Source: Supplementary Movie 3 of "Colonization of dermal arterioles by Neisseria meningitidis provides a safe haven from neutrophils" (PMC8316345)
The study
The authors graft human skin onto immunodeficient mice, so that human dermal vessels join the mouse circulation and carry mouse blood. They infect the mice intravenously with Neisseria meningitidis, which adheres to human endothelium, and study the neutrophil response by intravital imaging and other methods.

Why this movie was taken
It covers the late phase of infection. Grafted Rag2-/- gamma-c-/- LysM-gfp/+ mice received 10^7 bacteria and were imaged through a skin flap by spinning-disk confocal microscopy, as maximum intensity z-projections. Magenta: LysM-GFP, bright in mouse neutrophils and dimmer in monocytes. Green: iRFP-expressing bacteria (overlap with magenta may look pale). The field contains an infected human vessel. A title card comes first. Later frames have two panels: intravital images with a clock on the left, and a gridded view for cell tracking on the right, with yellow arrows from the tracking. Stacks were taken every 30 s for 30 min, from about 16 h post-infection; clock in hh:min:sec. Scale bar 50 µm.

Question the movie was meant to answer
At this stage of infection, where are the neutrophils in the grafted tissue, and how do they move, if at all?

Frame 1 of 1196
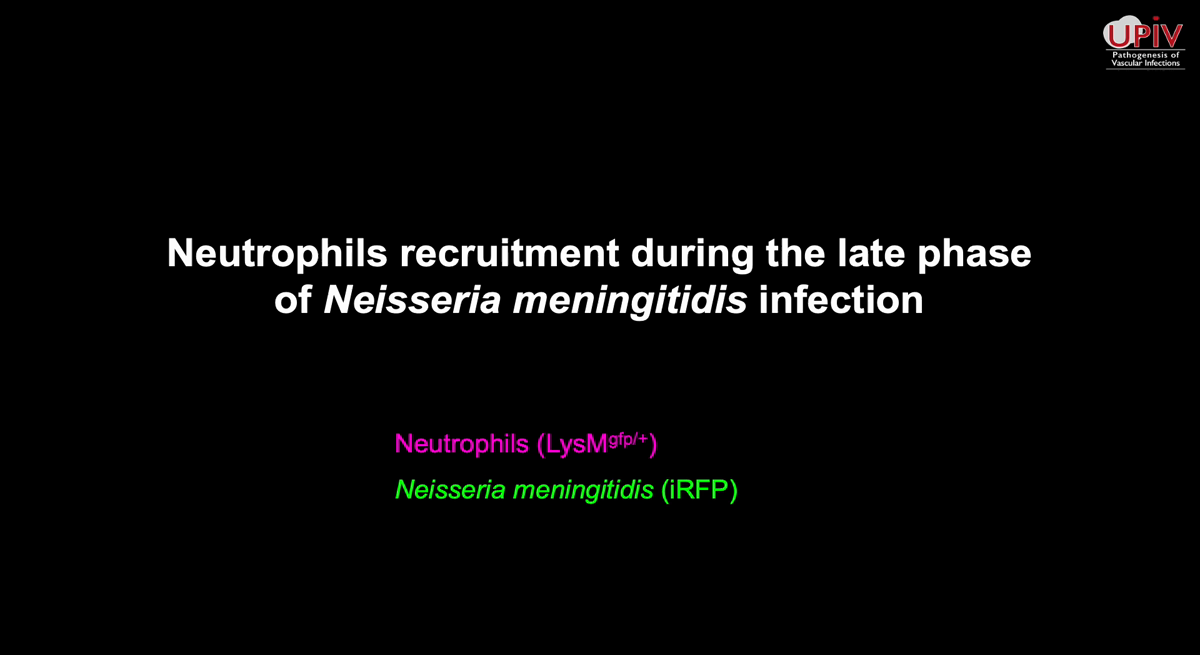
The system is a chimeric skin graft in which human dermal vessels are perfused by mouse blood, so human endothelium meets mouse leukocytes. Neisseria meningitidis is known from other work to attach to human endothelium through type IV pili, multiply there as aggregates and clog vessels, promoting inflammation, thrombosis and leakage. Inflamed endothelium normally displays selectins, ICAM-1 and chemokines, which make neutrophils roll, arrest, crawl and cross the wall, preferentially in venules; in tissue they then follow chemoattractants. How well mouse neutrophils read human endothelial signals is part of what this model tests.

The host lacks T, B and NK cells, so the response rests largely on innate myeloid cells. LysM-GFP reports mainly neutrophils, with dimmer monocytes, while iRFP reports the bacteria. About 16 h after infection, the movie asks whether neutrophils sit inside the infected vessel, along its wall or out in the dermis, and whether they stay put, wander or migrate directionally. Confined cells would suggest adhesion or phagocytosis at colonies, while converging tracks would suggest a chemotactic source; a z-projection alone cannot prove that a cell is outside the lumen.

This frame is only a title card naming neutrophils and bacteria, so it shows nothing yet about the state of the tissue.

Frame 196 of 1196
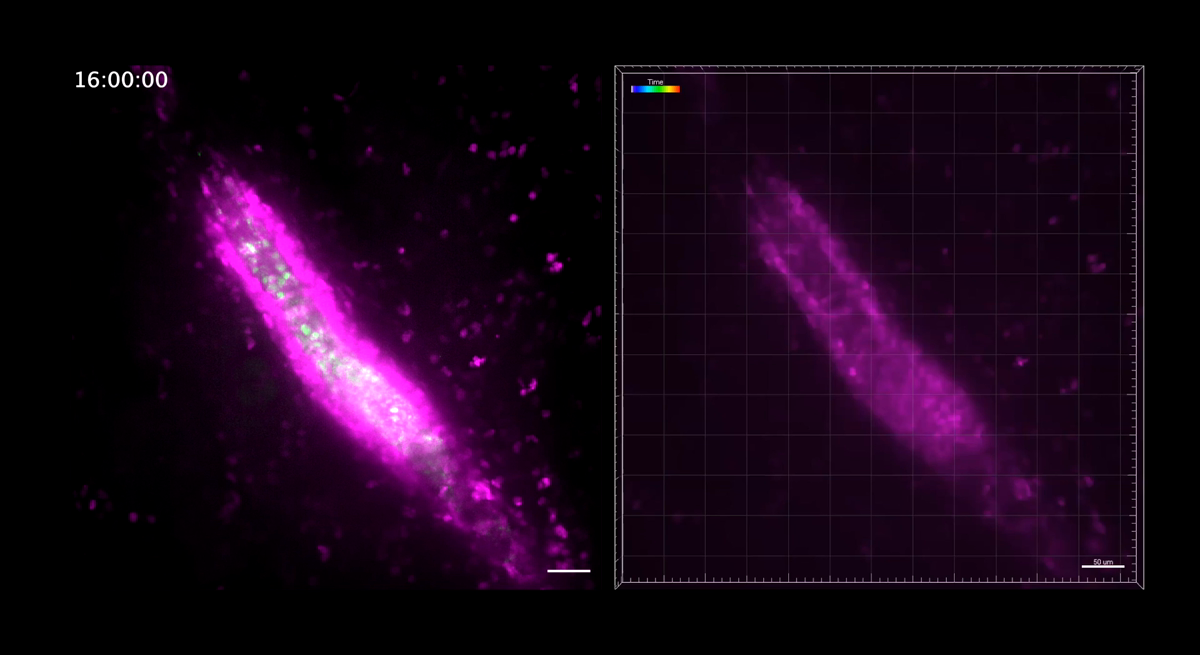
By 16 h, the host has massed its myeloid cells on the infected human vessel: LysM-GFP cells pack a segment several hundred micrometres long, while only scattered cells lie in the surrounding dermis. The iRFP bacteria are concentrated along the vessel's core, flanked by a dense GFP sheath. This arrangement suggests that inflamed human endothelium can hold mouse neutrophils, probably through adhesion molecules and chemokines displayed where the bacteria colonise. The sheath could be cells adhering inside the wall, a cuff that has already crossed it, or both; the projection and its saturated signal do not separate these.

Bacterial and neutrophil signals overlap in the core, some in clumps about the size of a cell, which fits phagocytosis but could also be cells lying over colonies. The scattered cells, more numerous on one side of the vessel, have probably extravasated, though some may sit in small unlabelled vessels. This is the first time point and no tracks are drawn, so movement is still unknown.

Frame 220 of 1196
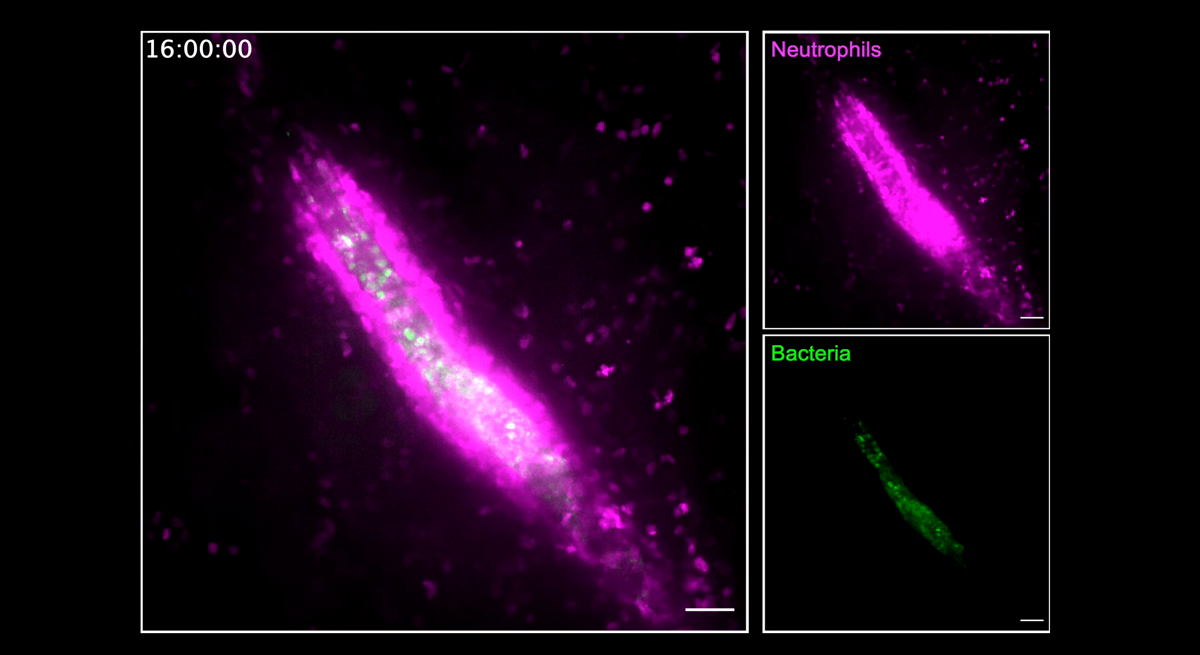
No time has passed for the tissue: the clock still reads 16:00:00, so nothing has moved. The separated channels do show more clearly how host and pathogen are arranged. The meningococci remain confined to the vessel, with iRFP forming a narrow strip along its core and none detectable in the surrounding dermis. LysM-GFP cells occupy a wider band around that strip and continue beyond its lower end. This fits infection held at the endothelium or in the lumen, with neutrophils gathered around it, although sparse bacteria in the dermis could be too dim to see.

The bacteria are punctate in the upper segment, where GFP is strongest along the two flanks, and more continuous in the wider lower segment, where GFP fills the whole width. The puncta may be small colonies or bacteria inside phagocytes, and the lower segment probably holds denser colonies with neutrophils packed among or over them. The scattered dermal cells carry no visible bacteria, so they were probably drawn by inflammatory signals rather than by local infection.

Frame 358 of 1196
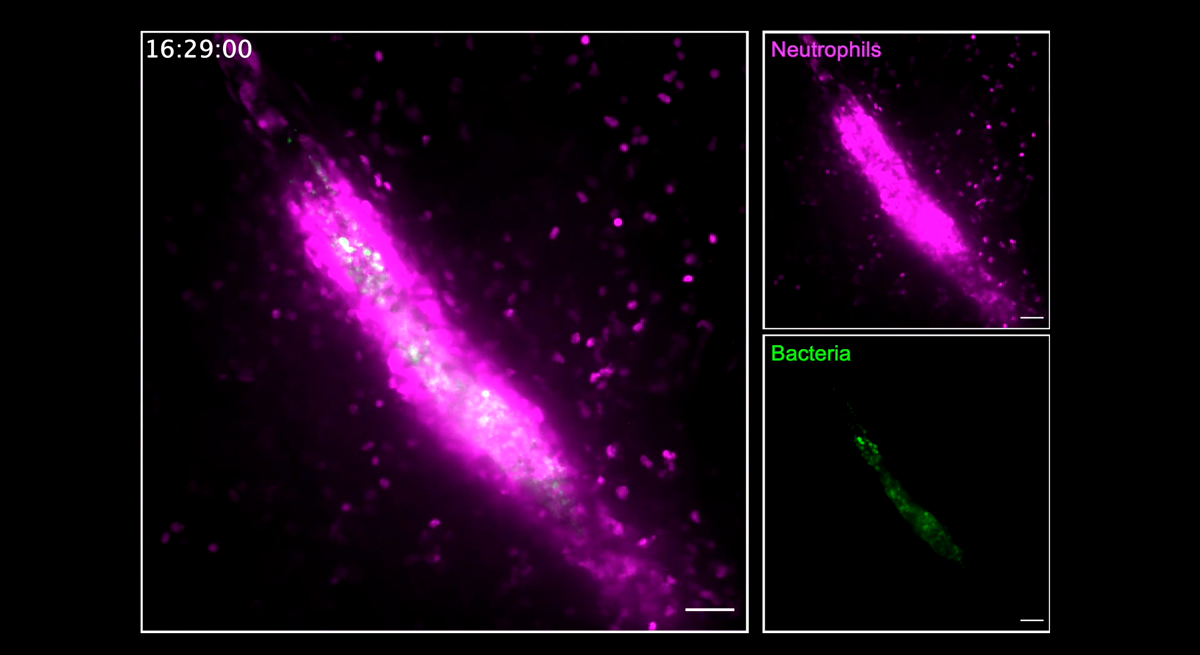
The myeloid cells hold their position around the infected vessel for 29 minutes, while motile cells in the dermis already drift toward it. The LysM-GFP sheath neither disperses nor moves away, so signals at the infected wall probably keep retaining cells. In the upper segment the paler core looks filled by the end, but GFP there rises only about 15–20%, mostly in the last ten minutes, and one flank brightens about as much. Neutrophils may be pushing in among the bacteria or piling up over them, but the saturated display exaggerates the change and a small focus shift could contribute.

The meningococci stay within the vessel and do not visibly spread into the dermis. Their strip becomes patchier: bright puncta persist and strengthen near the upper end, while iRFP fades between them and in the lower mass. Phagocytosis could gather bacteria into such clumps, but bleaching or focus could also cause the fading, and uptake is not resolved.

The scattered dermal cells change position and shape while the sheath stays put. Among those that clearly travel, most end nearer the vessel, from both sides, so the movement has a net inward bias. About three times as many lie on the populated side throughout.

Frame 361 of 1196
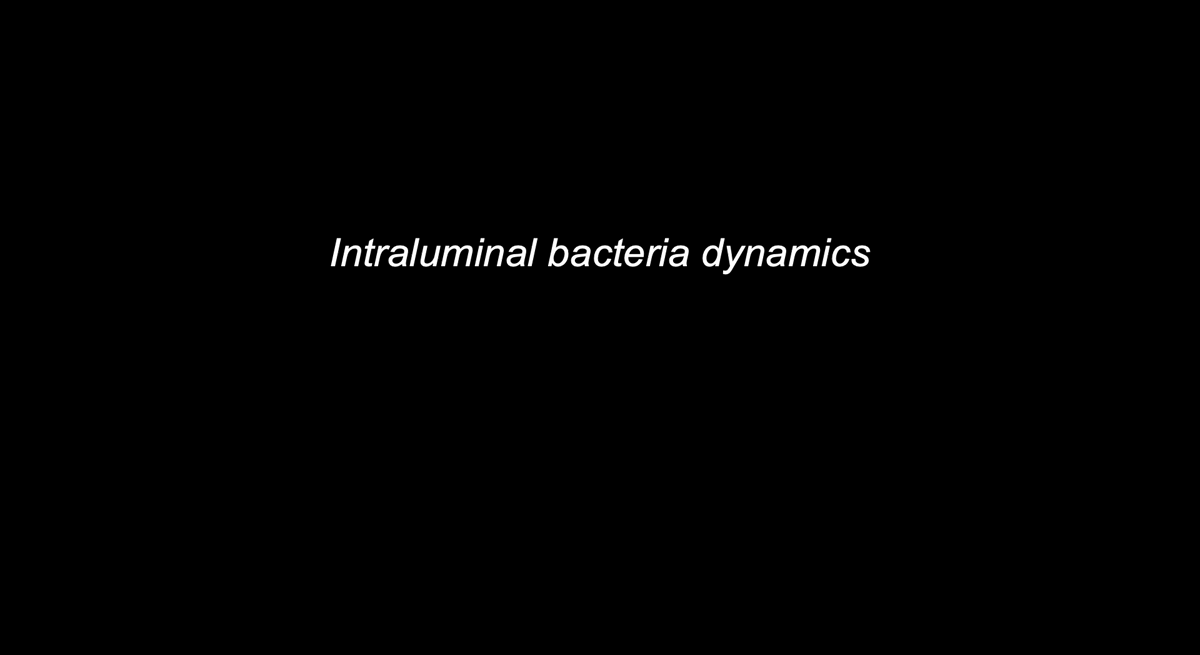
The infected vessel reaches the end of this half-hour recording, at 16:29:30, with its organisation intact: in the last 30 s the LysM-GFP sheath and the iRFP puncta keep their places, and the dermal cells barely shift. Whatever retains the myeloid cells there is still holding them, and no late burst of migration or bacterial spread occurs.

The current frame is a title card that turns to "intraluminal bacteria dynamics". It supports the earlier reading that the meningococci are inside the vessel, but as the authors' label rather than as new evidence.

How the bacteria move should help with the open question of uptake. Colonies held to endothelium by type IV pili should stay nearly fixed or change shape slowly, whereas bacteria inside neutrophils should travel as cell-sized clumps together with GFP. Loose bacteria could also drift if blood still flows.

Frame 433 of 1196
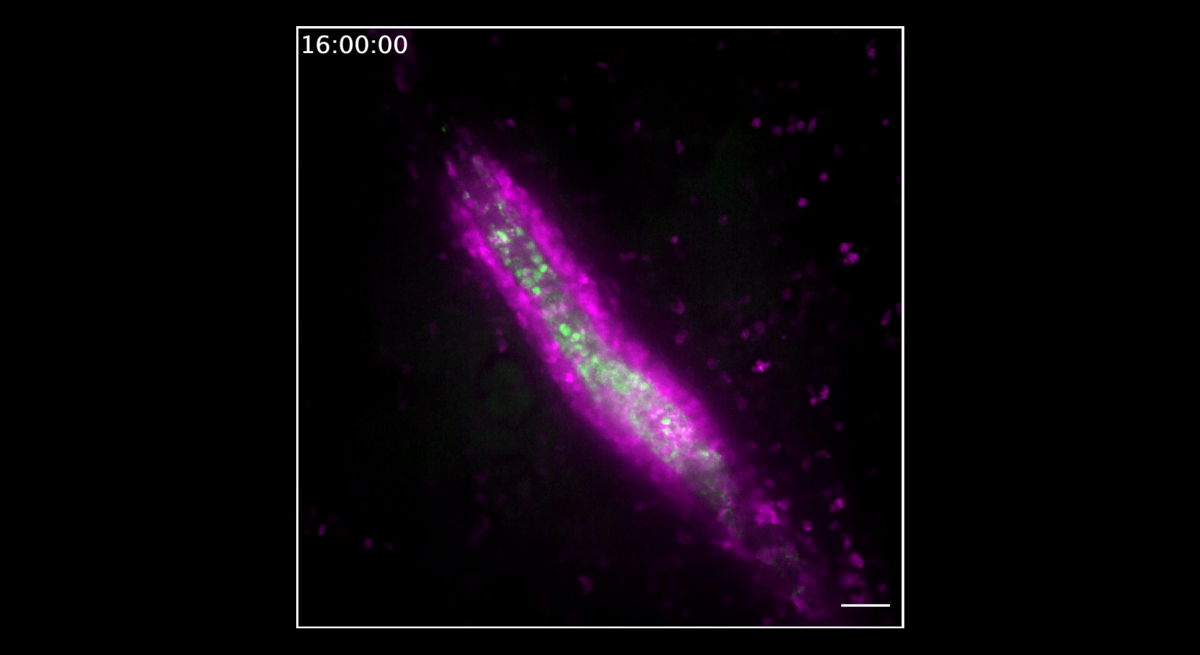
The recording restarts at 16:00:00, so the tissue has not advanced: this is the same infected vessel in its starting state, and nothing can yet be said about how the bacteria move.

It does sharpen the question of uptake. In the upper segment, many meningococci sit in discrete, rounded iRFP clumps roughly 7–10 µm across, about the size of the scattered LysM-GFP cells in the dermis (about 9 µm) and far larger than a single meningococcus, which is about 1 µm. That fits neutrophils loaded with bacteria, although compact colonies could look the same. Most clumps carry no more GFP than their surroundings, and only a few, including one of the brightest near the upper end, coincide with extra GFP. The glow of the thick sheath could mask a loaded cell, so this neither shows nor excludes uptake. Lower down, iRFP is more diffuse and mixed with GFP, probably bacteria and myeloid cells packed together.

The GFP-rich flanks carry almost no iRFP. If the core is the lumen, as the authors' label implies, these flanking cells are probably a cuff in or outside the wall, but the projection cannot prove it.

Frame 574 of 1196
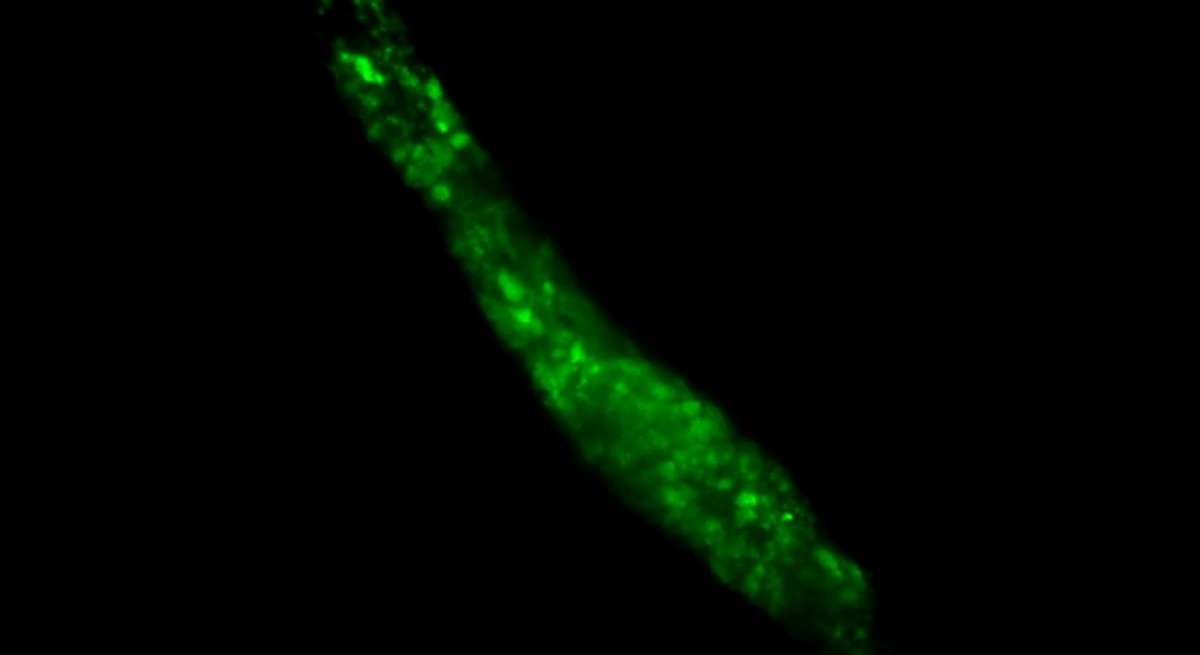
The meningococci churn locally inside the vessel without streaming along it. Viewed alone and enlarged, iRFP fills a sharply edged column, narrow above and wider below, as expected of bacteria enclosed by the wall. Over roughly 8 min of tissue time, judged by matching the clumps to the earlier clocked view, the largest bright clump near the upper end and several others keep their places to within a few micrometres. One bright clump midway down shifts by about 12 µm obliquely across the column, past its elongated neighbour and toward a dimmer body. No stream runs downstream, so bulk flow through this segment is probably slow or blocked, although sparse fast bacteria could be missed.

A displacement of about 1 µm per minute by one clump, while its neighbours stay put, would suit a slowly crawling neutrophil carrying bacteria. Attached colonies could also creep or deform: retraction of type IV pili is known from other work to tune the viscosity and shape of meningococcal aggregates and let them fill confined channels (PMC7909687). With LysM-GFP hidden for display, joint movement of bacteria and neutrophils cannot be tested, and movement or shape change alone does not settle uptake. Local dimming may be focus or bleaching rather than killing.

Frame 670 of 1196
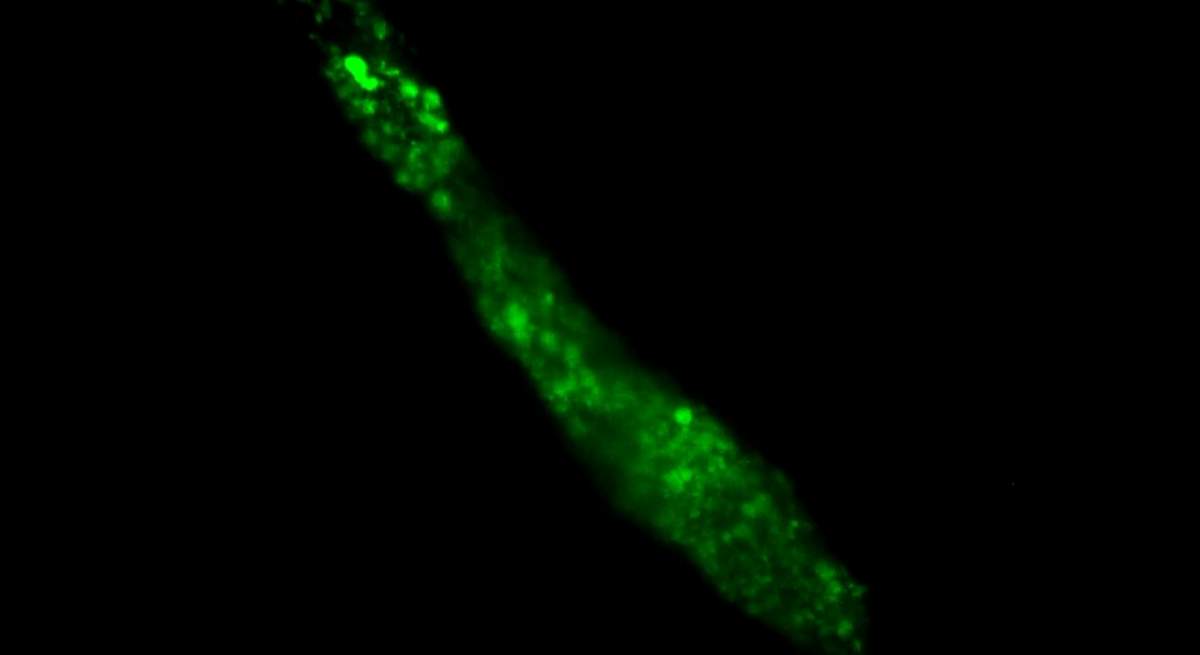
The meningococci are sorting into fewer, more discrete bodies while staying inside the vessel, over roughly the last 20 min of the recording. In the upper segment, iRFP that formed a ragged chain along one side resolves step by step into separate round clumps, and the brightest clump becomes rounder and more intense. One neighbouring clump fades over the same period. Midway down, one of two adjacent bodies rounds up from an elongated shape and stays brightest at its centre, as its partner shrinks and fades. In the wide segment the diffuse iRFP thins and looks more granular, while one round body near the edge brightens almost where it lies.

Neighbours brightening and dimming together cannot be bleaching alone, though movement in depth could contribute. Neutrophils may be gathering bacteria into cell-sized packets. Colonies rounding up by pilus-driven cohesion would look similar, and with LysM-GFP hidden, uptake stays unproven. The bodies creep by some micrometres, the pair midway by about 10–15 µm along the column, part of it a slow shift of the whole vessel. No clump is swept downstream or leaves the vessel, which again fits slow or blocked flow.

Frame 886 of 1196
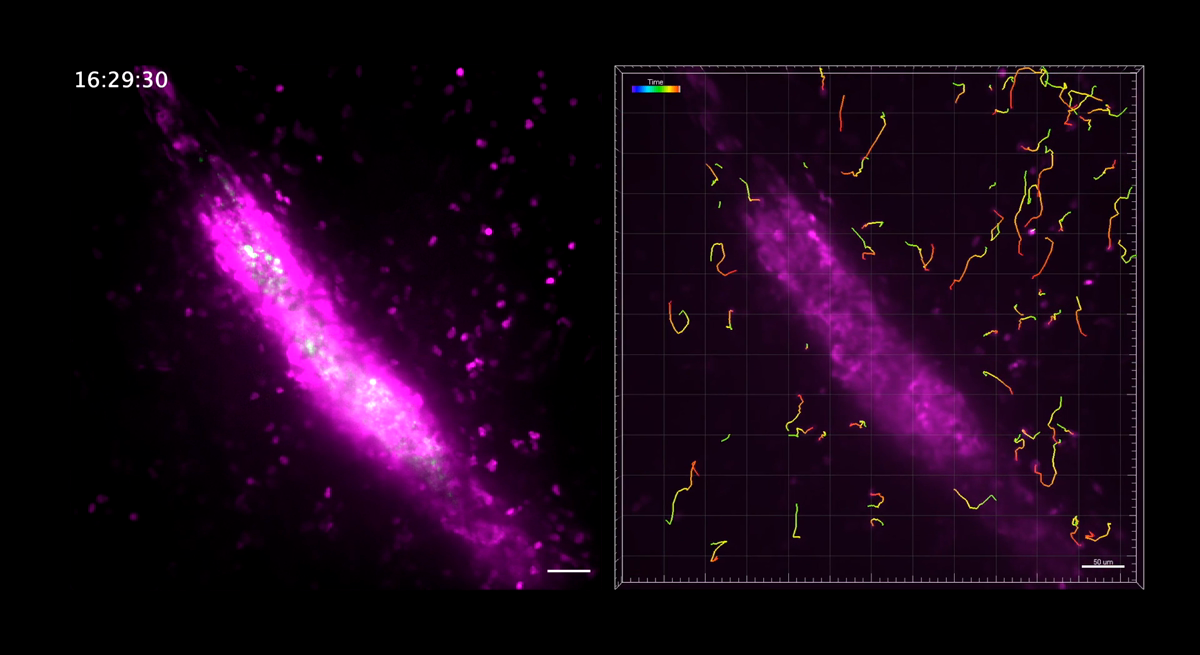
The recording replays from 16:00:00, now tracked, and it shows neutrophils outside the vessel actively crawling through the dermis with a net bias toward it. LysM-GFP cells on both sides follow winding paths, some covering about 50–90 µm in roughly 10 min. Travelling cells typically manage about 4 µm per minute, with a spread of about 2–8, as expected of amoeboid migration in tissue. Others loop back or hardly advance. Many paths curl or run alongside the vessel for a while, but in each ten-minute period more travelling cells end nearer the vessel than farther away, strongly so in the first 20 min and weakly in the last 10. Winding paths with a net approach from opposite sides fit noisy chemotaxis better than aimless patrolling, and argue against carriage by flow.

The infected vessel keeps its dense sheath and gives almost no tracks. Crowding probably prevents single cells being followed, so this does not prove immobility. In the dimmer GFP view of the tracking panel, the upper segment's paired flanks give way to a patchier, cell-textured fill that includes the core. Since one flank brightens about as much as the core, this is compatible with neutrophils redistributing among, or over, the bacteria but does not establish it.

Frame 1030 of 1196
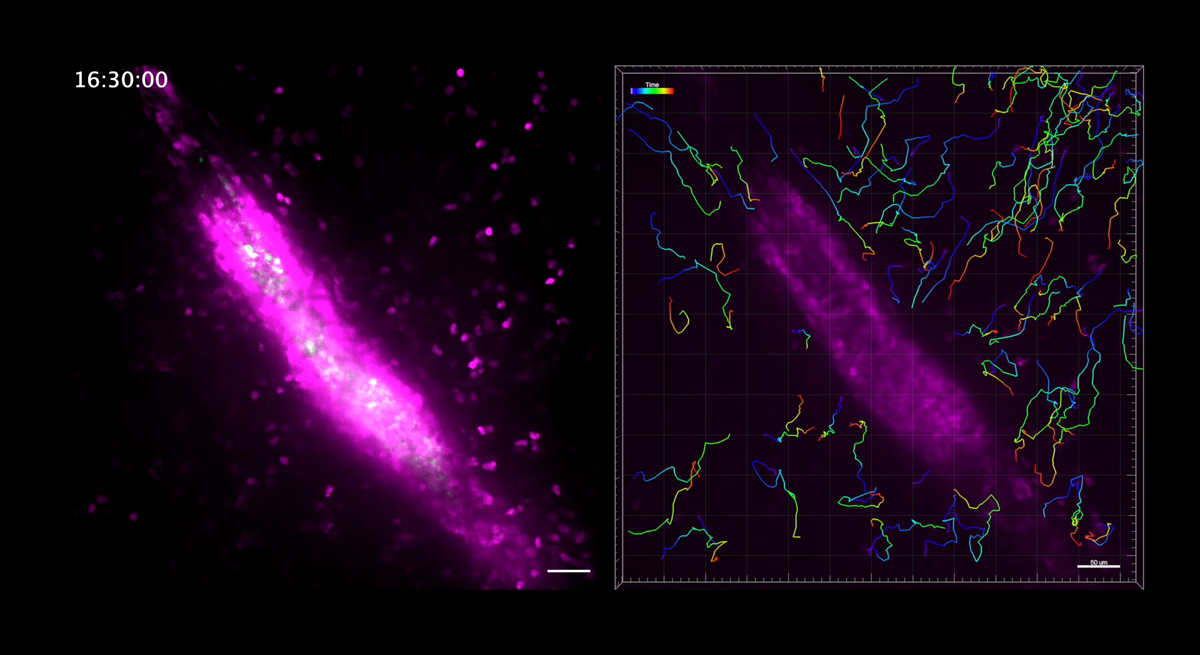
The half-hour record of all tracked cells shows neutrophils roaming the dermis around the infected vessel while those in its sheath stay massed. With full paths displayed from start to finish, many LysM-GFP cells have crawled winding routes, the longest exceeding 200 µm, whereas others only looped locally. The clock advances just 30 s, to 16:30:00, then stops, so this is accumulated migration rather than a new burst.

Many paths begin far out and finish nearer the vessel, on either side, even though they turn, loop or run along it on the way, so any attraction acts on cells that keep reorienting. On the more populated side, bundled paths suggest shared routes, possibly matrix fibres or small unlabelled vessels. Few tracks enter the sheath, so recruitment into it is neither shown nor excluded.

The tracking view's GFP again shows paired flanks because the starting image is displayed once more, not because neutrophils have left the core.

